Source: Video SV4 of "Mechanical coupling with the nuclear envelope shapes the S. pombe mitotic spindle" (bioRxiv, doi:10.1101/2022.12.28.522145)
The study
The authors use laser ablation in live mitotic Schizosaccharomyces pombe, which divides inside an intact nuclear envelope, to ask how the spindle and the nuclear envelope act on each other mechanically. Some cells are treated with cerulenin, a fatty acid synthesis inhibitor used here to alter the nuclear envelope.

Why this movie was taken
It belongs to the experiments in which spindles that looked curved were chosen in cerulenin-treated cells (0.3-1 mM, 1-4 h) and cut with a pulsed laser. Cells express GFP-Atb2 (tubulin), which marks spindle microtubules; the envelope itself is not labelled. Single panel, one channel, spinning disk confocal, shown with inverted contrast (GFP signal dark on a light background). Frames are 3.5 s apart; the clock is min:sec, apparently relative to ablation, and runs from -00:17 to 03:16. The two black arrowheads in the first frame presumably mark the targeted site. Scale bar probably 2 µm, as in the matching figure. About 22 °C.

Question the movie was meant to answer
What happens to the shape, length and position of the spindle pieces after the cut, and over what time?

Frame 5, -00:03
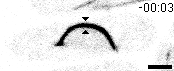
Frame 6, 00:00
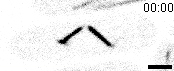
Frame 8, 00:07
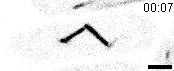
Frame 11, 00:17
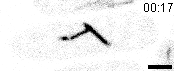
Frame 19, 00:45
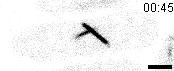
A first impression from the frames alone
The nuclear tubulin excess vanishes at the cut and returns within about 45 s, suggesting a brief envelope breach that reseals. Seen: the diffuse GFP-Atb2 under the arch, about three times the cytoplasmic level before the cut (note 3), is at cytoplasmic level in the first frame after it. By about 00:45 it is back to roughly twice that level, in a smaller region. Inference: the pulse may have holed the envelope, so soluble tubulin equalised, then the hole closed and import resumed. The missing cytoplasmic brightening, used in the notes to favour bleaching, is weak evidence: the nucleus is a small fraction of cell volume, so released tubulin would be strongly diluted. If the envelope opened, the fast recoil mixes severed-rod straightening with release of load from the nucleus. Bleaching of the freely diffusing nuclear pool remains a real alternative.

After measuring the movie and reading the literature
Cutting laser probably bleaches free tubulin in nucleus
In both yeast spindle-cut movies where it could be measured, the glow of free tubulin in the nucleus drops in the first frame after the laser cut and partly returns within about a minute, which fits bleaching by the laser better than a brief opening of the nuclear envelope, though no test of the envelope itself was possible.

What could not be tested comes first. There is no second-colour nuclear marker, no envelope marker, no off-spindle pulse and no raw data, so the cause of the drop is inferred.

The observation is real in this cell. Before the cut, free GFP-tubulin in the nucleus is 2.6-3.1 times as bright as in the cytoplasm. In the first frame after, it falls from about 25 display units to 5, then climbs to 13-14 by 0:45 and 15-18 by about 1:00. It is not glare from the arch, and neighbouring cells hold steady over the first 20 s, though they drift later.

The proposed brief breach is not supported. Spilled tubulin should brighten that cell's cytoplasm; with an assumed nuclear share of 5-10% of cell volume, from 8.9 to about 9.7-10.6. It read 8.0, then about 7.3. SV2, an ase1Δ cell whose legend mentions no cerulenin, also loses nuclear signal without cytoplasmic gain and recovers. That is 2 of 2 testable spindle cuts; SV1 has too little nuclear excess to count.

In the one deliberate envelope cut shown, SV5, the pulse gives a step down without a cytoplasmic rise, and the nucleus empties 5-6 s later. The authors report a mean leak delay of 11 s and leak time of 7 s, and averaged nuclear signal stays low for two minutes over 23 cells. SV4 instead loses signal at once and begins recovering in the next frame.

Some results go against my reading or weaken it. SV2's nucleus stops just above its cytoplasm, not below as in SV4. SV4's cytoplasm keeps falling after the first frame, which an instant bleach alone does not explain. In SV5 only one side of the cytoplasm brightened, not above its level at the movie's start, and the step is read from two partly exposed frames either side of a blank gap, so fast leakage then is possible. Heavy black clipping makes all ratios nominal.

I still favour bleaching of the soluble nuclear pool, at about 75% for these two cells. The 20-30 pulses span more than a second, time for much of a diffusing pool to cross the beam (inference). Refilling may come from import or from shrinking spindle halves; this is untested, as is whether a small silent hole also forms.

The source paper neither mentions nor plots the drop, though Fig 2D shows it. It does name photobleaching on ablation as a reason for using GFP. The lesson is narrow: in these movies, instant loss of diffuse GFP at the pulse is not by itself evidence of nuclear rupture.

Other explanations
A. Brief envelope breach with resealing (first reader), about 12%. For: arch apex near the envelope; SV5 gap cannot exclude fast early leakage; SV2 stops near, not below, cytoplasm. Against: no cytoplasmic gain in 2 of 2 cells; the same drop in SV2, whose legend mentions no cerulenin; known envelope cuts leak after 11±3 s with tau 7±3 s and stay low on average for 2 min. By the paper's k=4Dr/V with assumed tubulin D of about 6 µm²/s, equalising in 1-3 s needs a hole of about 0.5 µm radius, shut within seconds. A mainly animal-cell review gives minutes to hours for recompartmentalisation.
B. Bleaching plus a functionally silent small hole, about 8%; untested, and allowed by the authors' model.
C. Out-of-focus spindle light lost at the cut, about 2%: against it, checks.
D. Global focus, lamp or display change, about 2%: against it, steady neighbours over frames 6-11, but they drift later.
E. Uptake of free tubulin into polymer, under 1%.
Recovery source (import versus release from shrinking halves) is untested; in both cells spindle halves shrink while the nucleoplasm refills.

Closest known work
Nearest: source preprint 10.1101/2022.12.28.522145 (opened). Same setup, reports GFP-NLS leakage after envelope cuts; does not report the soluble tubulin drop in spindle cuts. What is left as new is only that technical drop and return, in 2 cells.
PMC12871194 (opened, passages): same group, nucleoplasmic and midzone GFP-Atb2 with and without cerulenin; no pulse-induced drop in passages read.
PMC6468777 (opened): about three-quarters of S. pombe mitotic tubulin is soluble; nucleus and cytoplasm not separated; bleaching there is from imaging.
PMC13618999 (opened, passages): review of rupture and resealing, mainly animal cells; slower restoration.
PMC11253665 (opened, passages): nuclear leakage in S. pombe bqt4/lem2 mutants, genetic cause.
PMC9617480, PMC13169360: search listing only, not opened.
Searches for an ablation-bleached soluble tubulin pool gave no direct match; the search is limited to titles and abstracts.

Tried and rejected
Spindle haze: rejected. Global change: rejected for frames 6-11 only; SV4 neighbours drift later. Black clipping (Tobit means): drop and return survive, but corrected cytoplasm is near zero (3.2/4.5 to 0.1/1.5 at the cut), so ratios are meaningless; the top neighbour rose (1.5 to 4.4) in that correction, so it is noisy. SV1: perispindle 13.5 to 10.3 to 11.9, cytoplasm 11.3/12.2 to 11.0/9.5; spindle-contaminated, not counted either way. SV5 fully exposed pre-cut frames are saturated. Bleach gradient around the cut not attempted.

